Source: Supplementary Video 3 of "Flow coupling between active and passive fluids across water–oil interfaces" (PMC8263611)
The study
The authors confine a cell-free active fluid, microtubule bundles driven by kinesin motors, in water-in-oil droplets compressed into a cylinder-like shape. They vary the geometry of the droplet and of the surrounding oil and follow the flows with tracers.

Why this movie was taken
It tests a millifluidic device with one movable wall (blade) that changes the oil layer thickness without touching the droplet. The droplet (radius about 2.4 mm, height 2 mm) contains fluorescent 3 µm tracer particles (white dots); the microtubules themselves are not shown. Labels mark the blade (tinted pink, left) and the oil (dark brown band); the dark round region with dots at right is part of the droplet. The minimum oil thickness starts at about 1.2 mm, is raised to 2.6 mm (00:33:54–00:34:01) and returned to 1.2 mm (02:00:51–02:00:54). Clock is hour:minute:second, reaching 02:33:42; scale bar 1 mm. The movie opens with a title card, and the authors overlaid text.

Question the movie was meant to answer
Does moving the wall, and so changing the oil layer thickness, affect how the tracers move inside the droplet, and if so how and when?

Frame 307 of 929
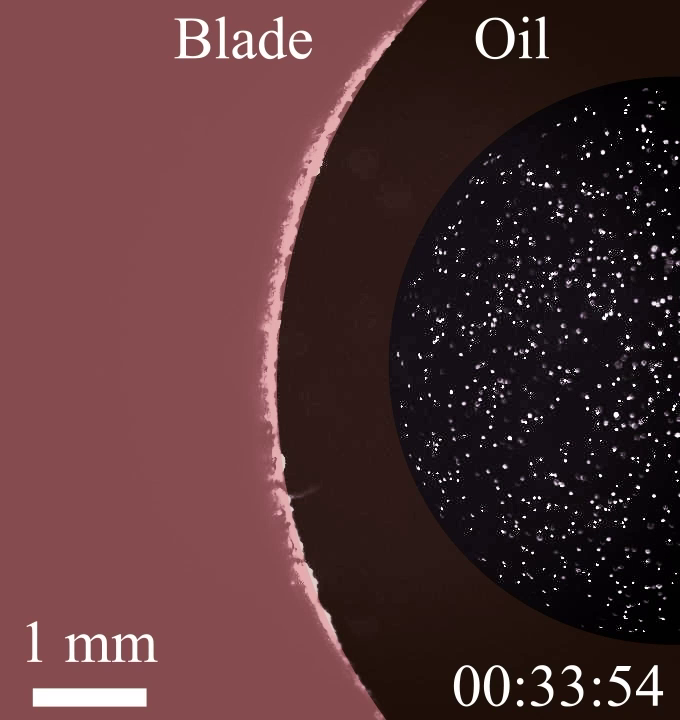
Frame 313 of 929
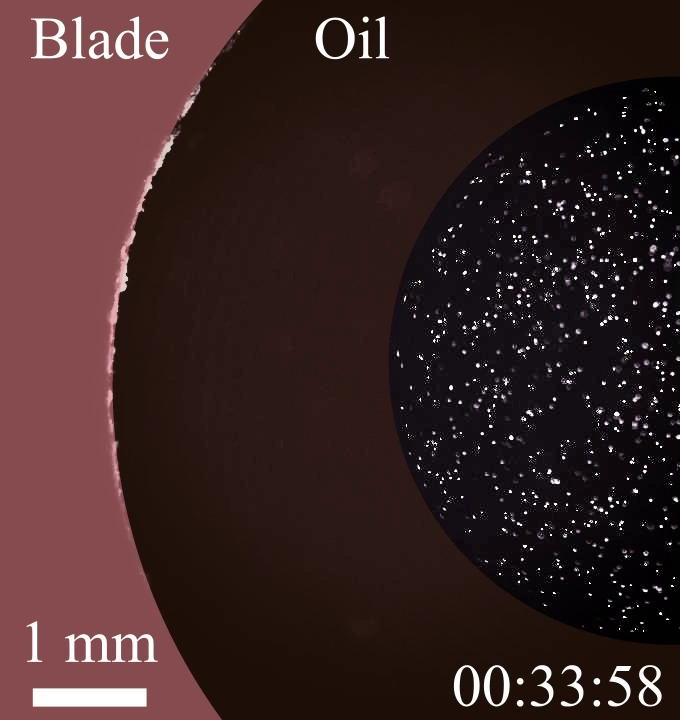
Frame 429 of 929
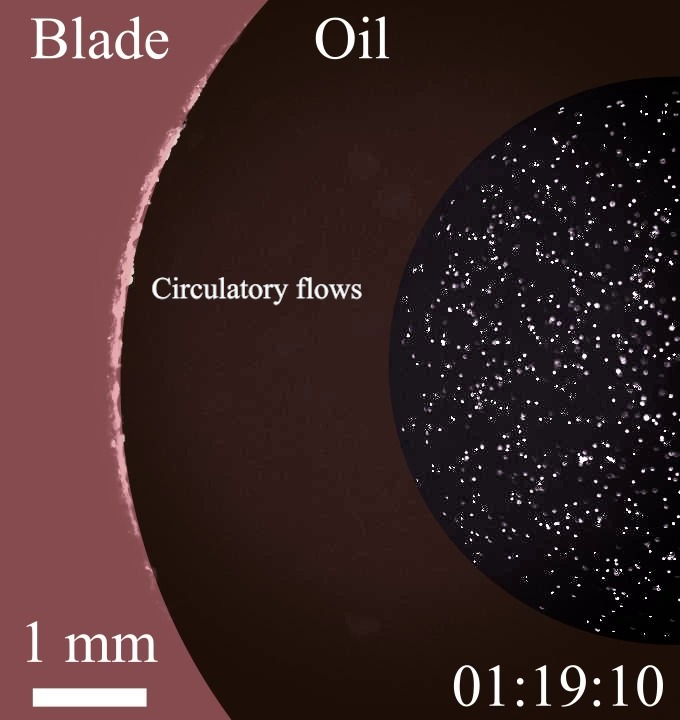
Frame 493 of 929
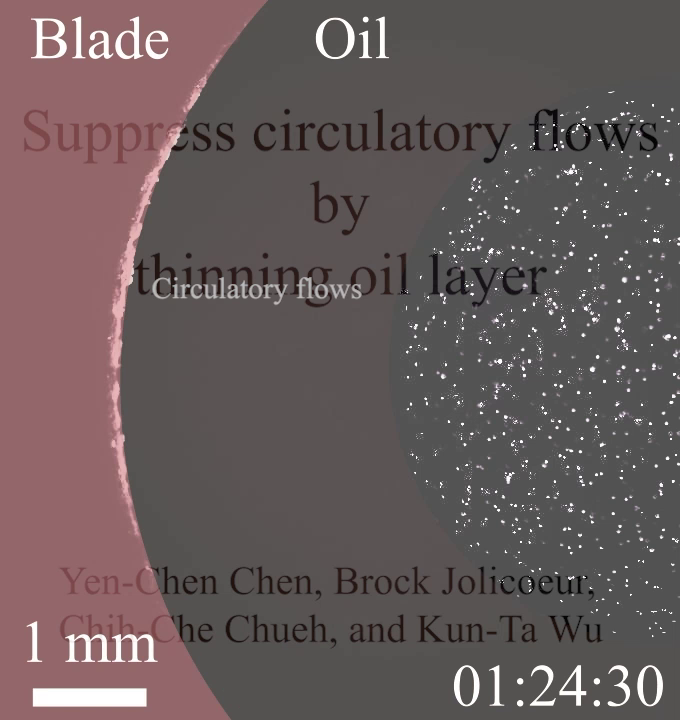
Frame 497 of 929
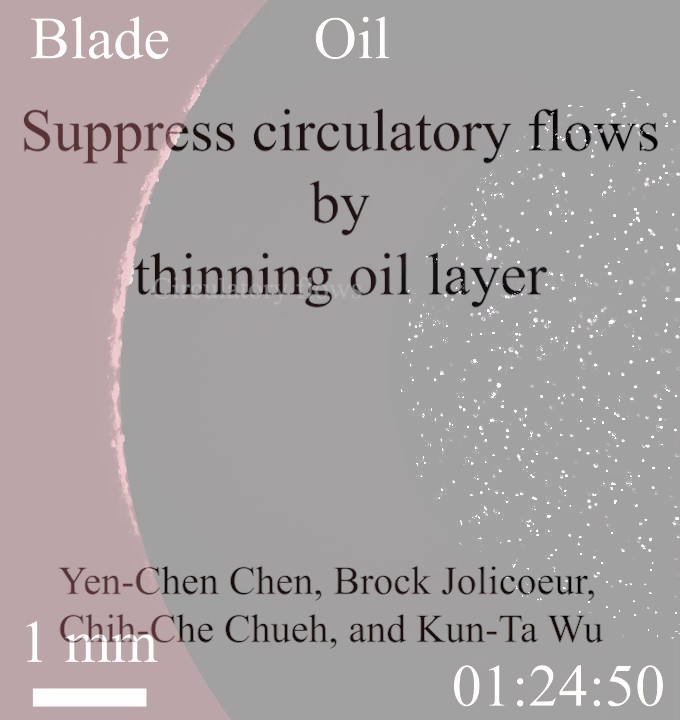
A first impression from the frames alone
The flow responds over minutes, far slower than the oil, and perhaps at different rates in the two directions. Tracer speed and drift were the same across both blade jumps. After thickening, no anticlockwise rotation built up in about two and a half minutes; the old clockwise drift only faded. After thinning, the score eased from about +0.4 to +0.2 within about three minutes. Viscous flow across millimetres of oil should adjust within seconds, so the slow variable is probably the orientation of the bundle network inside the droplet. Gain may be slower than loss, as in a nucleation-like or hysteretic transition, but the movie samples only every 100 seconds during both transitions (00:37:30 to 01:16:50 and about 02:04 to 02:25), so the rates are not measured.

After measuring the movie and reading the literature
Droplet swirl responds over minutes, as already plotted
When the oil layer around one active droplet was suddenly thickened and later thinned, the swirl inside did not change during either move, and its build-up and loss took many minutes; the authors already plot this, and a single run cannot show that the two directions differ in rate.

First, what could not be tested: there is one droplet with one opening and one closing, microtubules are not imaged, and the 100 s sampling in both gaps cannot be tracked. Hysteresis, nucleation and the slow variable are therefore untested.

The lag itself is real. In 2 of 2 blade moves, at about 1 s steps with 94-97% of tracers linked, azimuthal drift is unchanged: -0.27 to -0.22 px per step through the opening, +0.30 to +0.37 through the closing. An apparent reversal after closing comes from frame 763, a misplaced repeat of 02:00:52. Two and a half minutes after opening there is still no anticlockwise flow; COP is about -0.3 to -0.1 by two methods. Circulation is established by 77 min.

Against the first reader: the fall from +0.4 to +0.2 within three minutes of closing is not reproduced. Control-corrected tracking gives 0.20-0.27 after and 0.20-0.25 before; the cruder method rises from 0.24 to 0.37-0.49. The fading of the clockwise drift appears in only one method.

The rates called unmeasured are in the paper. Fig. 8c plots COP through both gaps and the text gives about 30 min for development. Fits to that curve, read by eye, give 10 min for onset (95% 7-16) and 20 min for loss (2.4-180), so slower gain is not supported. The loss is ragged: COP was already falling before the blade closed, and fell as far near 1.4 h with the blade still.

Why minutes? Momentum should cross 1.2-2.6 mm of this oil in about 2-9 s (supplement values; my arithmetic), while tracers at about 8 µm/s need about 5 min per radius. A fresh droplet in fixed thick oil also took about an hour. I infer slow droplet-scale self-organisation.

Movie S4 counts against a slow network. In 2 of 2 ceiling moves the new state is there in the first 20 s bin: COP 0.47 after squeezing, 0.04 after release (Fig. 8e,f). A related gel relaxes elastically in about 17 s. Caveats: direct stirring, a different droplet size, a prior swirl of 0.19-0.29, and cruder linking that gives only 0.12 after squeezing.

Verdict: the delay is confirmed and already in the source paper; direction asymmetry is not shown. The contrast between the two devices is the only part I did not find discussed. Repeated blade cycles at several thicknesses, with the network imaged, would decide.

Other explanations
(a) Ordinary fluctuation coinciding with the blade. Onset: unlikely (about 7%), since COP rises from -0.14 to 0.4-0.6 and stays high for about an hour, while the fixed thin-oil droplet of Fig. 1d stays near zero; but n = 1. Early decline after closing: about 40%. With the blade still, COP fell 0.68 to 0.33 in about 6 min near 1.4 h, and it was already falling from 0.53 to 0.37 before the blade closed (Fig. 8c).

(b) Nucleation-like or hysteretic transition: about 7%. Not tested: no thickness loop was run. Fig. 8c rises from the first points after opening, without a waiting period.

(c) Gain slower than loss: about 12%. The fit points the other way, with wide error.

(d) Ageing or ATP loss explains the late chaos: about 12%. Measured speed drifts down, which favours it; Fig. 1d shows a fixed 2.6 mm droplet still circulating at 3 h, which does not. ATP was not measured.

(e) Slow oil or residual blade motion: under 5%. Oil flow itself was not measured.

(f) Tracking or splice artefact for the no-step result: under 5%. The tracker gives opposite signs at the two moves, and the only apparent jump comes from misplaced frame 763.

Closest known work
Nearest, opened: PMC8263611, the source itself. Same experiment, slow onset stated as ~30 min, both transitions plotted. What is left: the seconds-scale check that nothing changes during the blade move, and the unremarked contrast between the blade and the ceiling.
PMC10165807 (opened, passages): light-switched kinesin-microtubule gel, elastic relaxation 17±9.8 s after deactivation; it changes activity, not the boundary, and has no droplet circulation.
PMC12708656 (abstract only): simulated discontinuous, hysteretic laminar-to-turbulent transition; activity is varied in an unbounded nematic.
PMC10133263 (abstract only): vortex flow in small kinesin-microtubule droplets; no boundary switching in the abstract.
Wu et al. 2017 Science (supplement reference 42): fixed confinement; my search did not return it, so not read.

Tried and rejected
Windowed cross-correlation PIV failed at 10 s spacing (median peak about 0.19, incoherent vectors). Displacement correlation at 1 s spacing gave a negative mean speed, so nearest-neighbour links were used there. One run stopped on an index error after six segments. In four-frame tracking about half the raw tracks are chance (control 67-75 of 112-163 per frame), hence the correction. Nearest-neighbour links in S4 gave only 0.18 before decompression and 0.09-0.15 after compression, against 0.3-0.6 by displacement correlation: mismatches dilute them, so the S4 contrast rests on displacement correlation plus Fig. 8e,f. S4 droplet circles were set by eye because automatic fits caught other bright objects. S4 3 mm bins after 54 min swing to -0.77 and are not trusted; S4 COP also eased from about 0.54 to 0.36 over 5 min after compression. Displacement correlation failed on S2 (COP above 1, negative speed); nearest-neighbour at 2 s gave 0.44 thick and 0.00 thin, falling to 0.11 at 6 s spacing. The 100 s gaps cannot be tracked (about 90 px travel, about 14 px spacing), so Fig. 8c was used. Hysteresis and nucleation were not testable.

